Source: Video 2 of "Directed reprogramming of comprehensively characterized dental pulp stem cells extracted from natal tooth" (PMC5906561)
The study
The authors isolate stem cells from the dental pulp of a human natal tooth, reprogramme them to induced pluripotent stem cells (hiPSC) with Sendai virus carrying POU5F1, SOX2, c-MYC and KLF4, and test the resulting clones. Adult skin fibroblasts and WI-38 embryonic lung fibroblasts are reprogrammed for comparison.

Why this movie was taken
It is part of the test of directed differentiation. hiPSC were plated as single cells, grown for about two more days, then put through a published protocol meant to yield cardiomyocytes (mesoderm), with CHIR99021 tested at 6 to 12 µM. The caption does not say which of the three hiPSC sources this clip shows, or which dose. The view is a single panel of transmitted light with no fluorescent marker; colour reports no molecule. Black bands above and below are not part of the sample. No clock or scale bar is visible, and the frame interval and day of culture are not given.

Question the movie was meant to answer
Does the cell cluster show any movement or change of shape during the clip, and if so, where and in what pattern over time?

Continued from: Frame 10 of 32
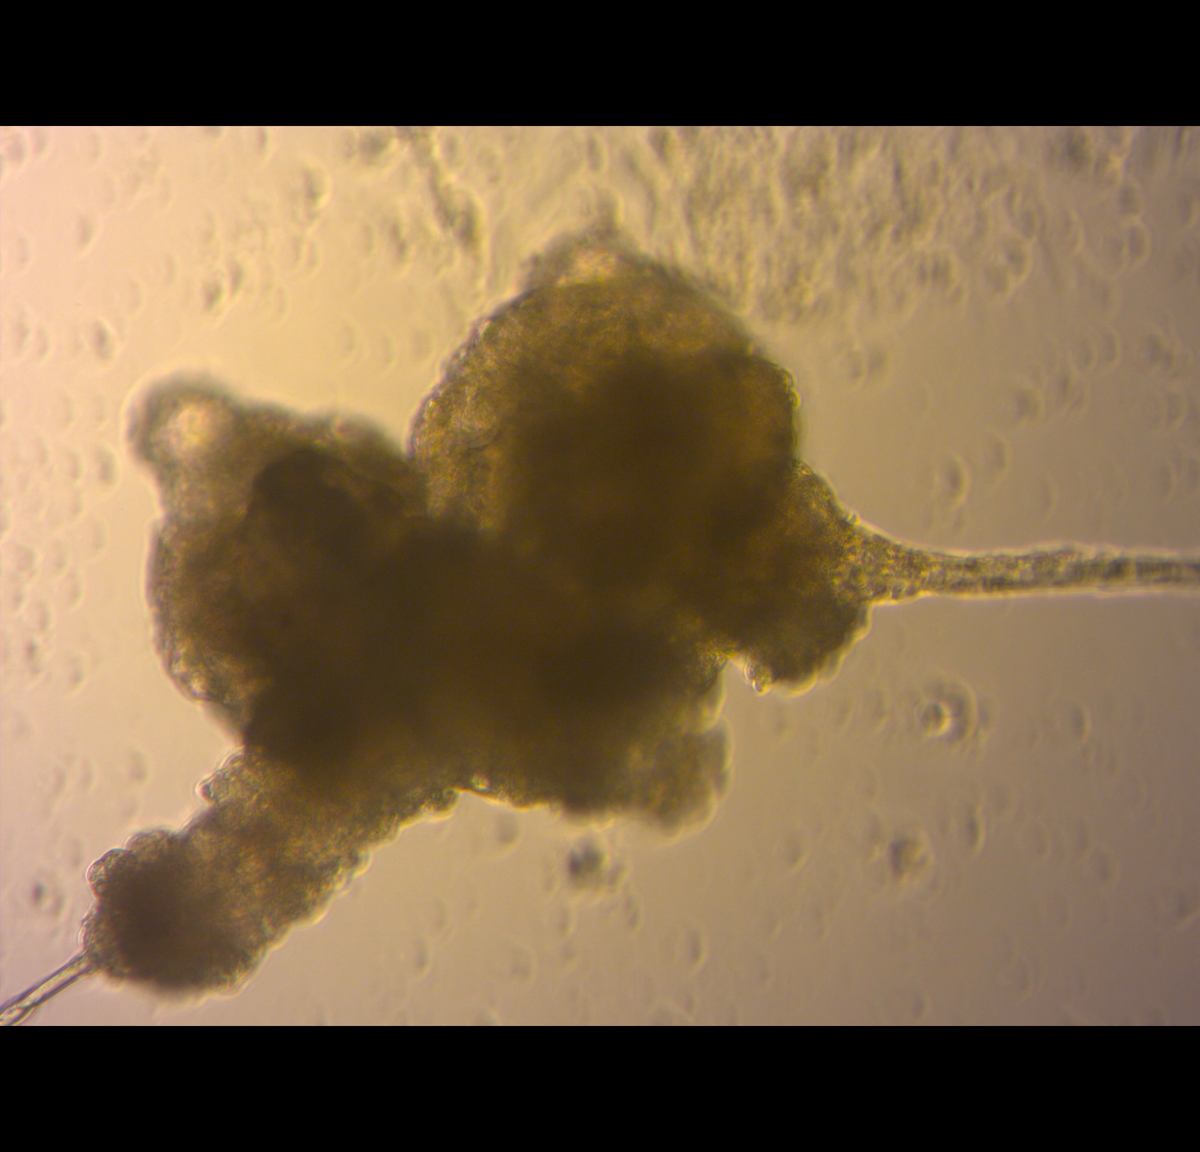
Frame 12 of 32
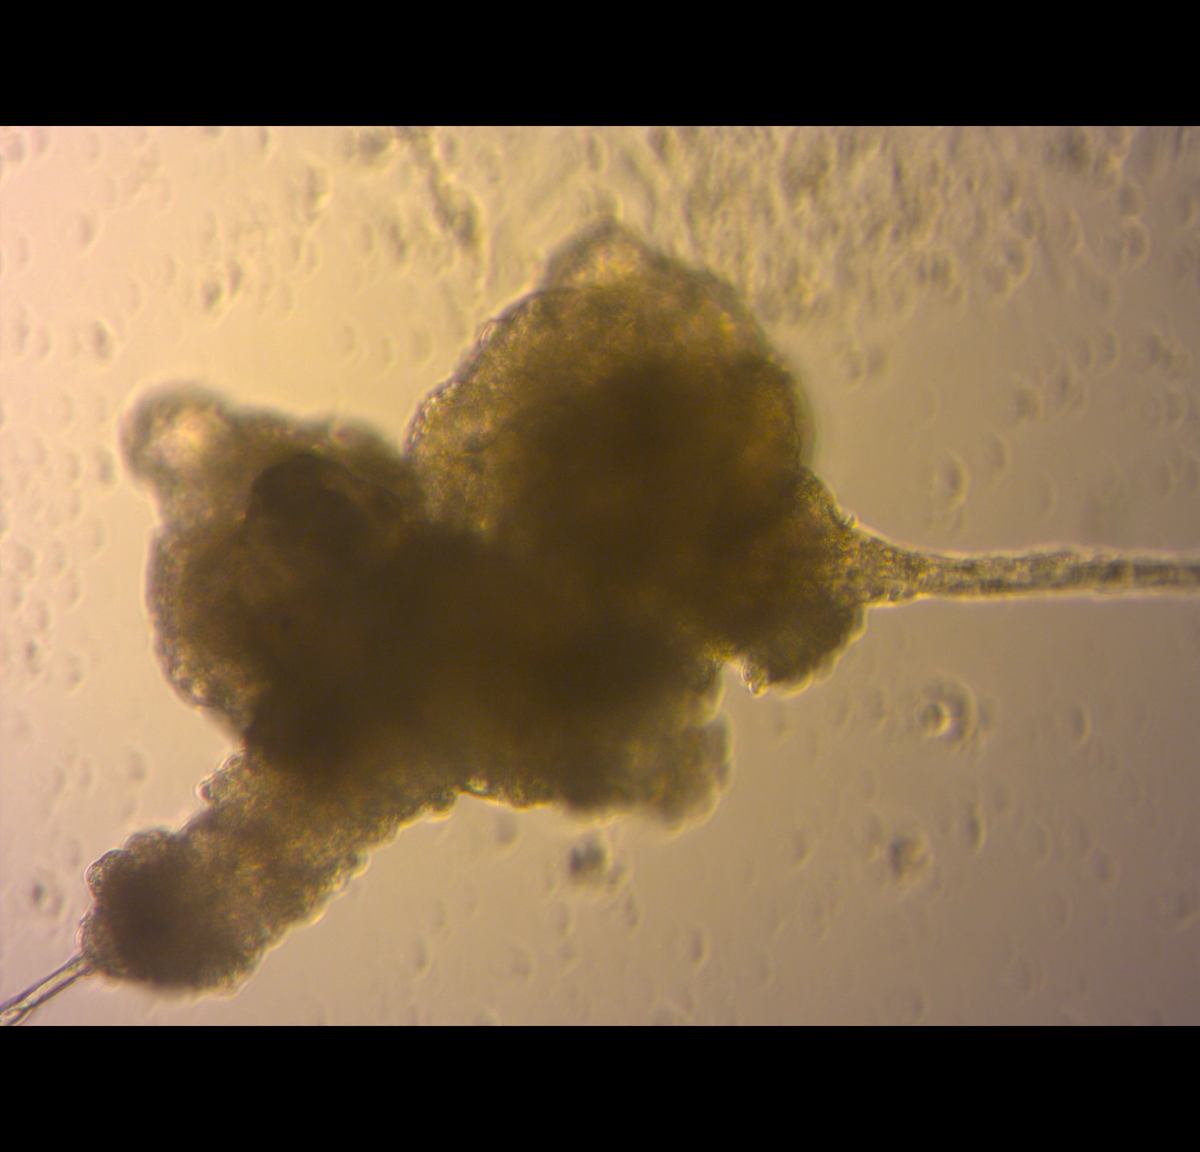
The aggregate contracts again, an excursion that begins abruptly after one still frame and repeats the large deformation of the first. The large lobe's crown swings toward the cord by about a twentieth of the lobe's width and comes into sharper outline, while its flank bulges outward and its notch smooths over. The dense core tilts only slightly. A blurred edge now lies beyond the flank's formerly sharp row of cells, so the lobe is probably rolling tissue from another depth into profile as well as bulging.

Tissue around the rest of the core converges on it. The vesicle-bearing lobe sinks strongly toward its base, the lower lobe rises, and the tissue just below the cord root is drawn slightly inward, all consistent with shortening in the dense core against the cord as a tether. The sinking was also present at frames 2 and 9, so it belongs to the shared pattern. Its sideways part varies: here the lobe shifts outward, whereas at frame 9 it shifted inward.

Recurrence strengthens the case for spontaneous beating by cardiomyocyte-like cells. Including the weak dip at frame 6, excursions now recur every three to four frames.

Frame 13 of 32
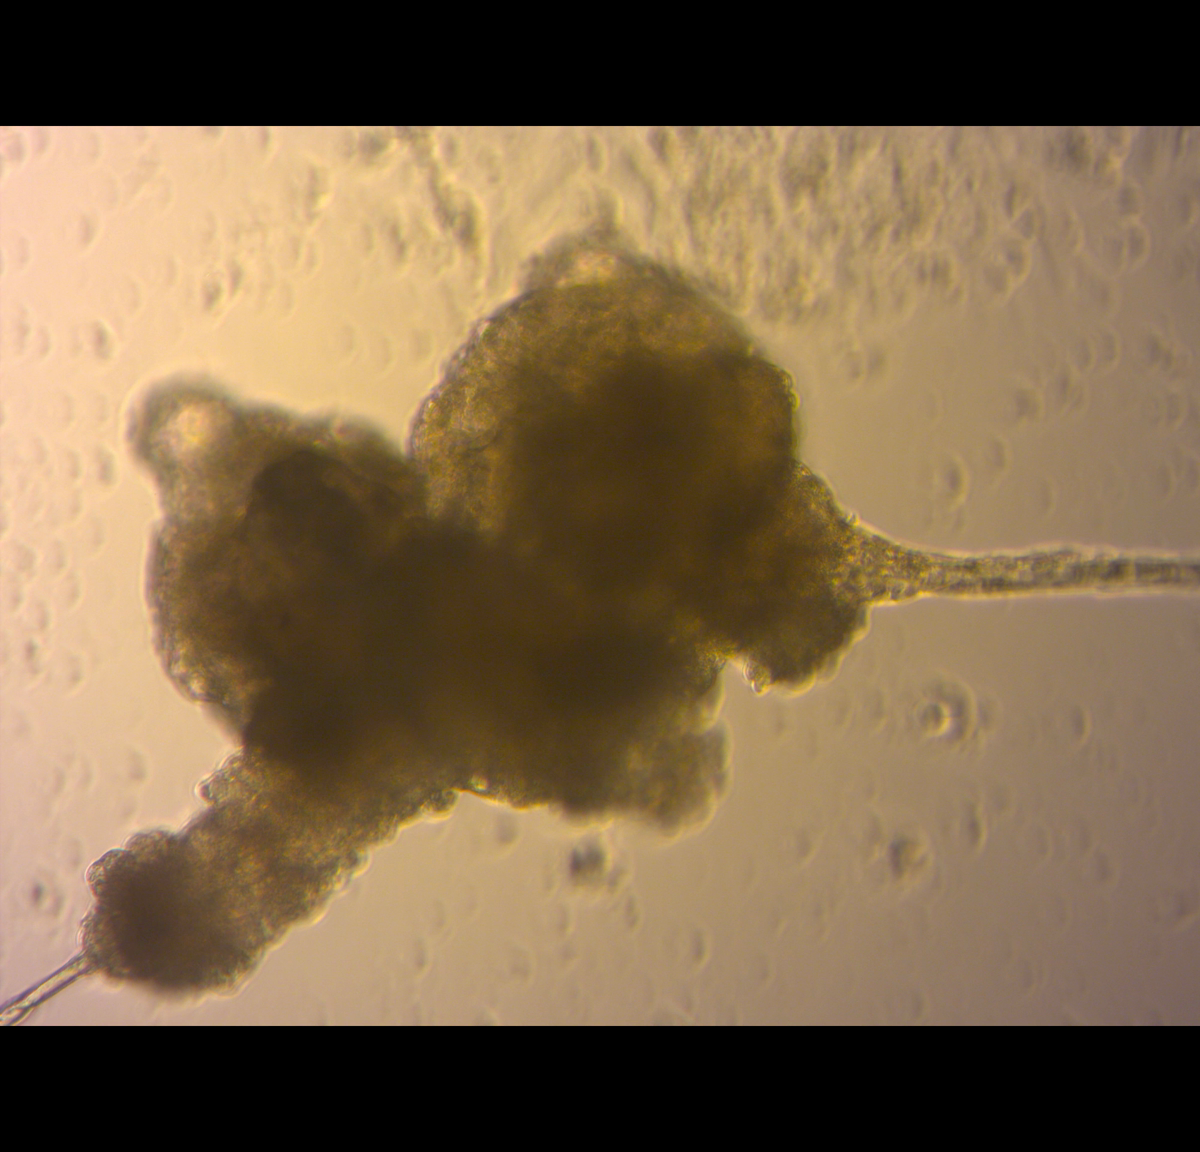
The aggregate relaxes from its latest contraction almost completely within one frame step. The large lobe's crown swings back from the cord side, its flank draws in, its notch reopens and its row of rounded cells returns to sharp profile. The lobe is therefore probably rolling back as well as shrinking inward.

The lower lobe drops and the tissue below the cord root, drawn inward a frame ago, eases outward again. That paired pull and release fits shortening cells in the core letting go, with stretched tissue and the tether supplying the recoil. The vesicle-bearing lobe lifts most of the way back and moves inward. Its lift repeats every earlier recovery, while its sideways return differs between cycles, so it is probably carried passively by whichever tissue pulls on it.

The bulge is again brief and the notched shape again its endpoint, strengthening the view that the bulge is the active phase. Cardiomyocyte identity is still inferred only from motion.

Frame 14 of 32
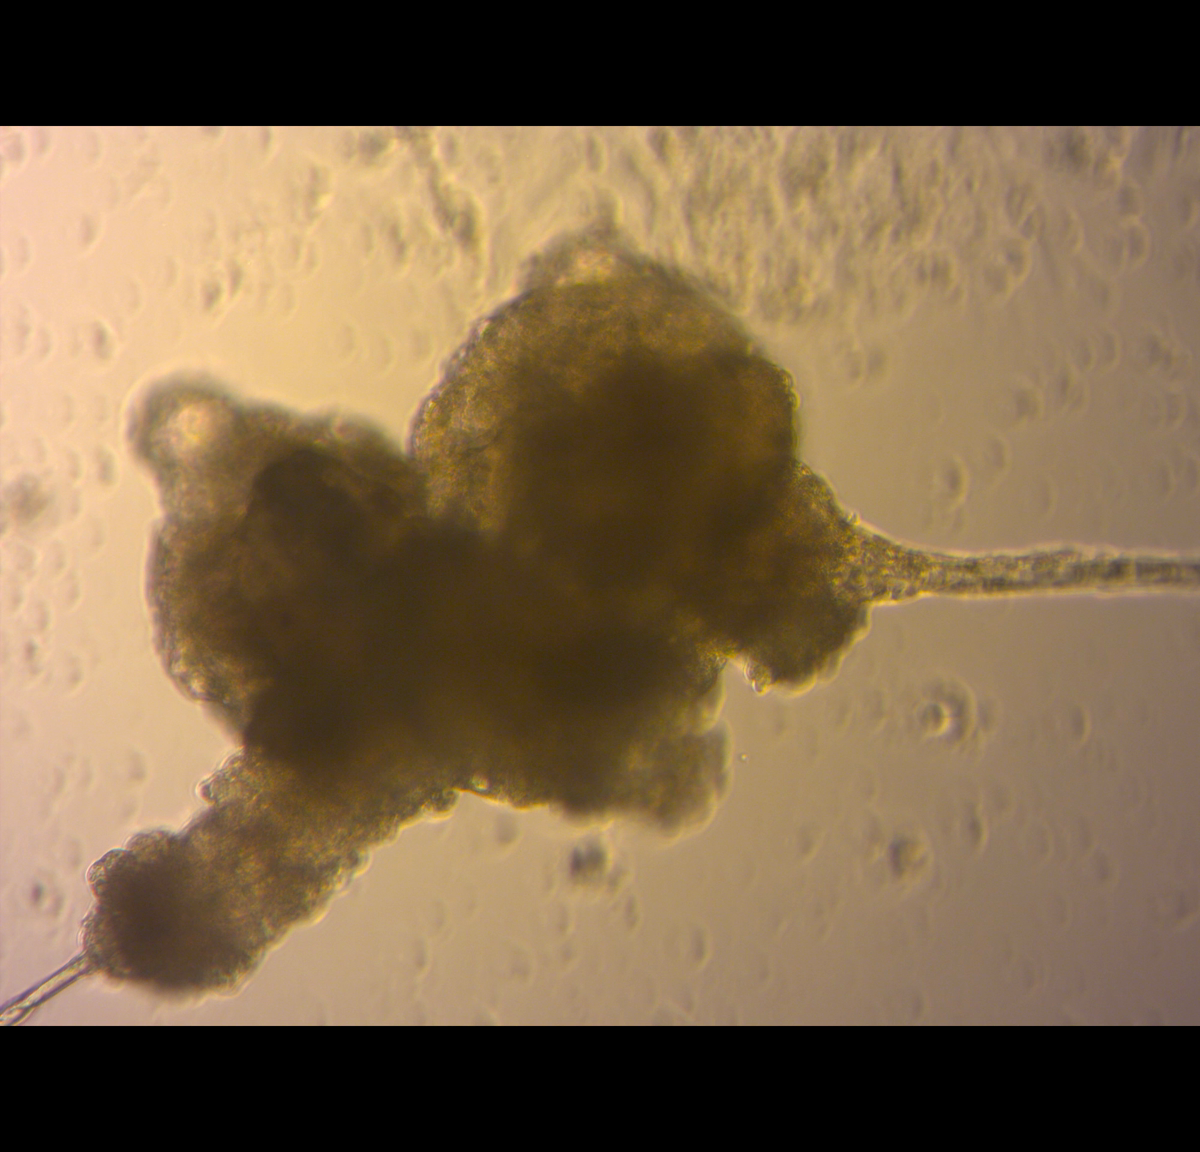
The aggregate rests in its notched shape. The vesicle-bearing lobe and the crown of the large lobe rise by a last trace, barely above frame-to-frame flicker, and the cord and far arm hold still. Recoil from the last excursion was therefore almost complete in the previous frame. If these are cardiomyocyte-like cells, calcium has probably been cleared from the cytoplasm and the sarcomeres are slack until the next action potential, though the movie shows only the stillness.

An out-of-focus particle has appeared beside the vesicle-bearing lobe, and a tiny speck near the lower lobe, so loose material is probably drifting in the medium above the settled debris. The tissue does not shift as they arrive, which argues weakly against gentle fluid flow as the cause of the earlier swings. It cannot exclude a stronger disturbance at those moments.

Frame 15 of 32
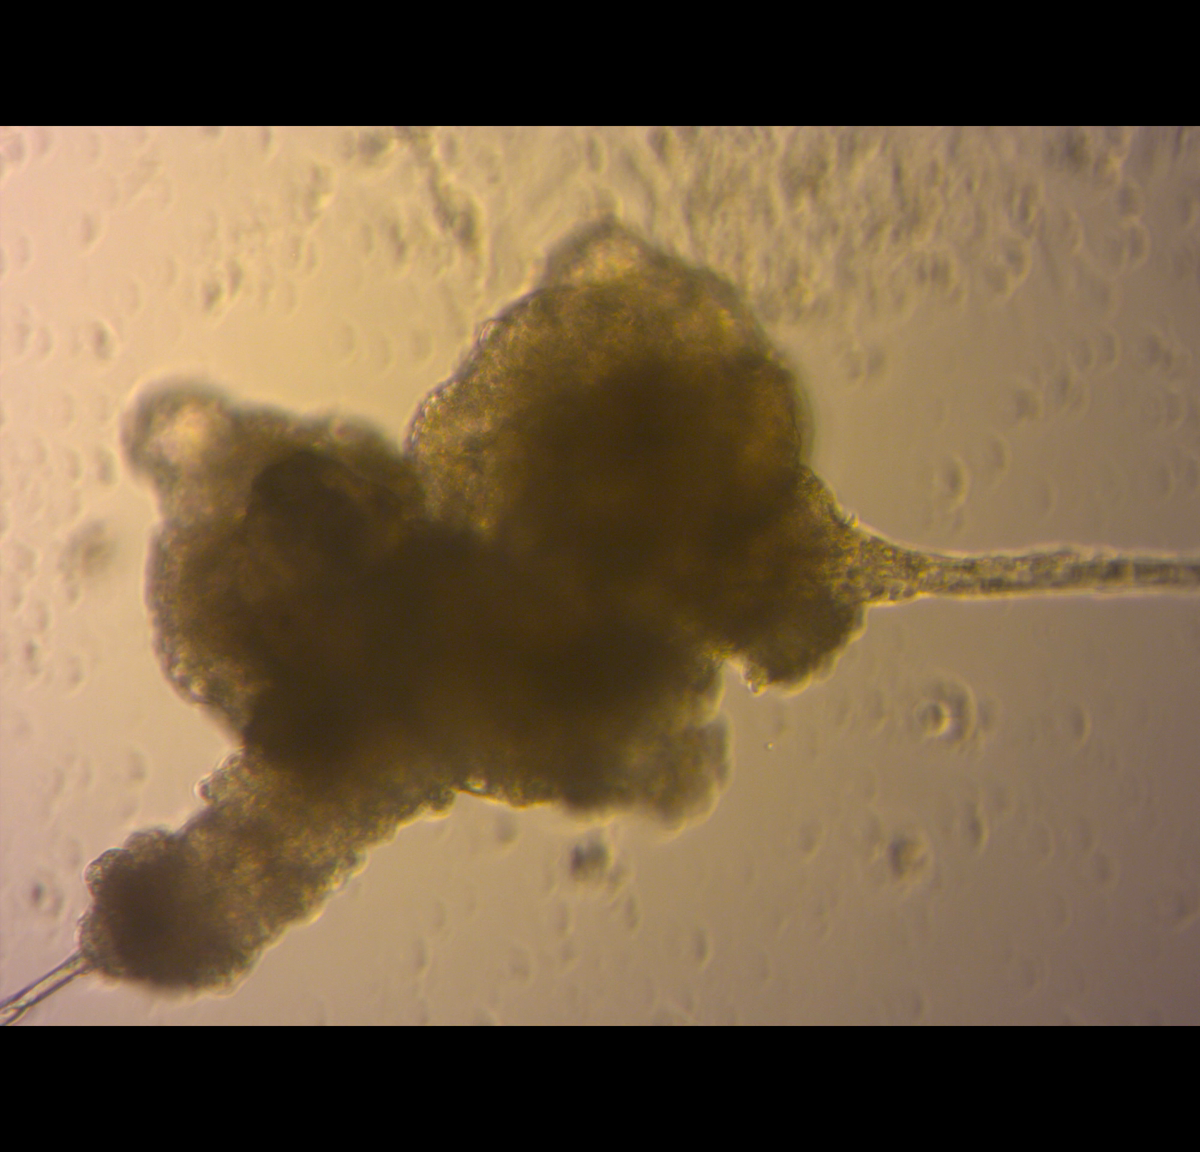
The aggregate contracts again, and the deformation closely repeats the one at frame 12. The large lobe's crown swings toward the cord and sharpens, its flank bulges outward and its notch smooths over, with a blurred edge again lying beyond it. The vesicle-bearing lobe sinks and shifts outward, the lower lobe rises, and tissue below the cord root is drawn slightly inward, all as before. The vesicle-bearing lobe sinks less than it did at frame 12, and the far arm shifts a little away from the cord. Such repeatability suggests that the same coupled cells shorten each time against the same tethers.

The loose particle and speck have both drifted toward the cord side, so the medium is moving. The crown moves that way too, yet the vesicle-bearing lobe and the tissue below the cord root shift the opposite way, which makes flow an unlikely driver.

The excursions at frames 6, 9, 12 and 15 are three frames apart. This hints at pacemaker-like regularity, but sparse sampling could still mislead, and cardiomyocyte identity remains inferred.

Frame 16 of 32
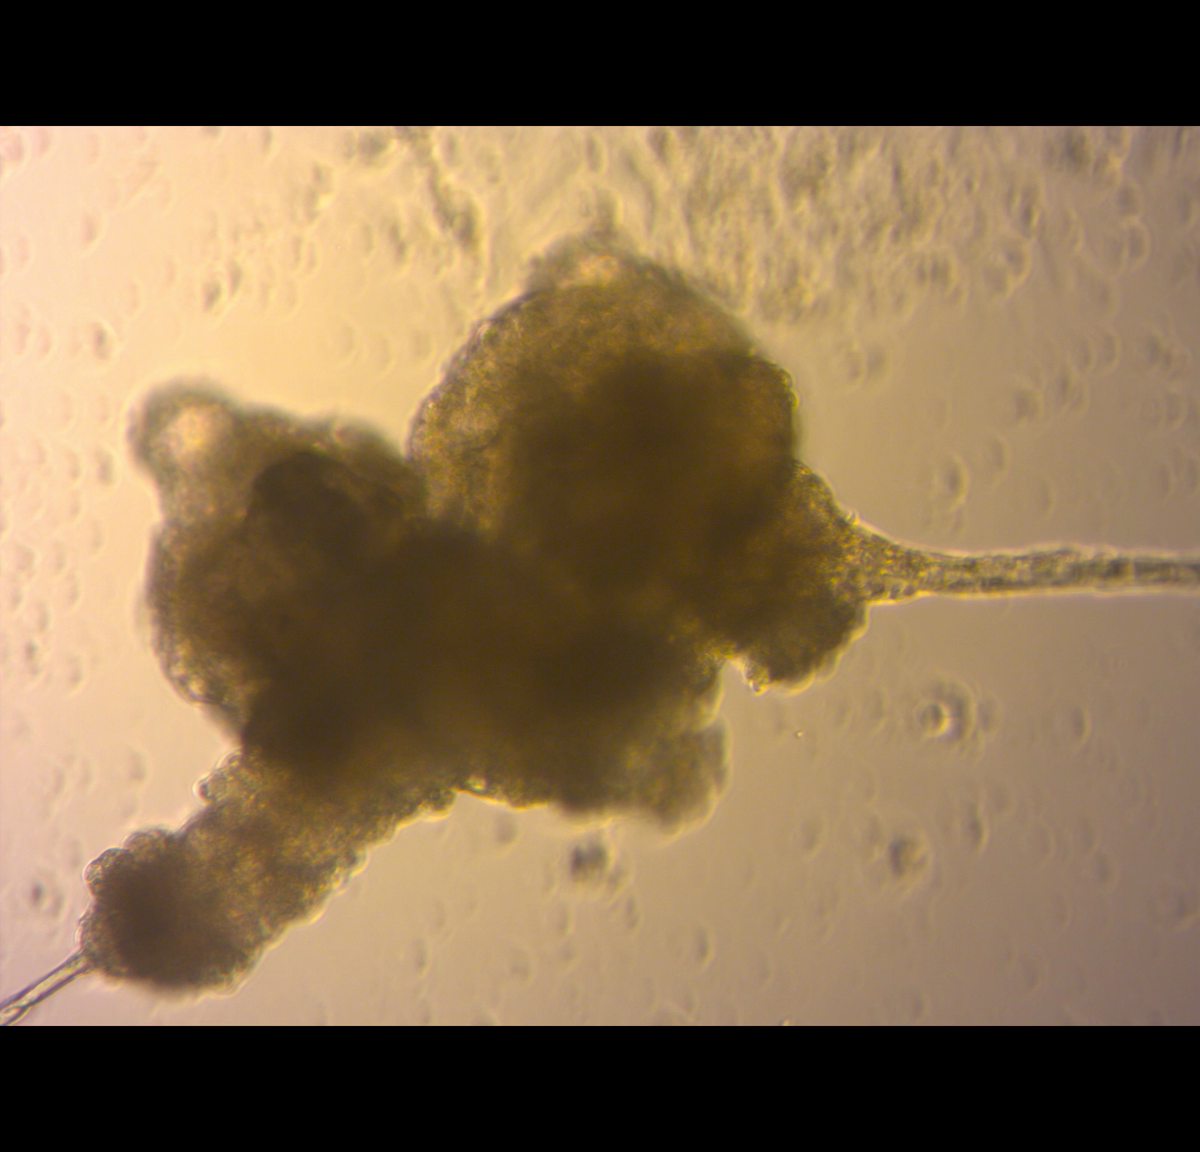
The large lobe relaxes from the contraction at frame 15, but its neighbour does not yet follow. The large lobe's crown swings back from the cord side, drops and blurs, its flank draws inward, its notch reopens, and the row of rounded cells there regains a sharper edge. The lower lobe drops and tissue below the cord root begins to ease outward. The vesicle-bearing lobe returns inward but stays as low as at the bulge, and the far arm remains displaced. This differs from frame 13, where the vesicle-bearing lobe had already lifted. It resembles frame 9, so that frame probably also lay on the falling side of a beat. Release therefore seems to pass unevenly through the tissue, perhaps because soft tissue recoils late or because its own cells relax later.

The loose speck keeps drifting toward the cord side while the large lobe's flank reverses and moves against it. Tissue that swings back in steadily drifting medium is probably driven by its own cells, which strengthens the case for spontaneous beating, though a contractile cell type other than cardiomyocytes is not excluded.

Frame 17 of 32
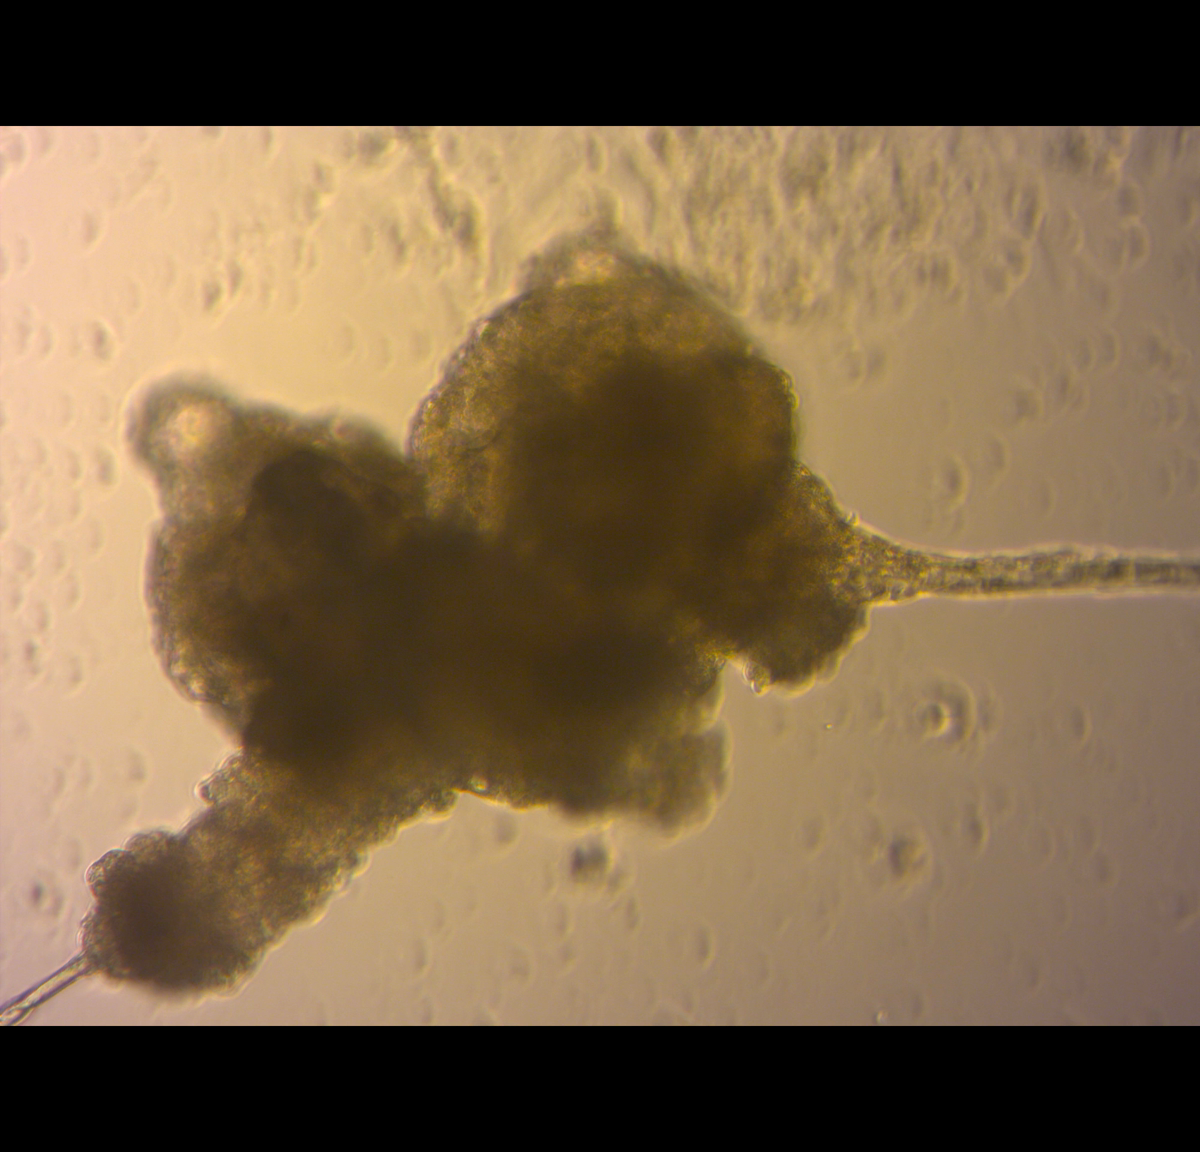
The aggregate finishes relaxing from the contraction at frame 15. The vesicle-bearing lobe, still low a frame ago, now lifts most of the way back. The large lobe's crown rises and tilts back slightly, the lower lobe settles down, and the far arm and its strand return toward the cord side. The notch above the cord stays open. These movements are far smaller than the bulge and run throughout the aggregate, so they probably are the tail of the beat: the large lobe released first, and the softer neighbour and the arm recoiled a frame later.

The loose speck keeps drifting toward the cord side, opposite to the crown's return, so flow is again an unlikely cause. The sequence of contraction, recoil and rest matches frames 12 to 14, only with a slower tail. If the three-frame spacing is real, the next frame should show another bulge; if it does not, the apparent rhythm would weaken.

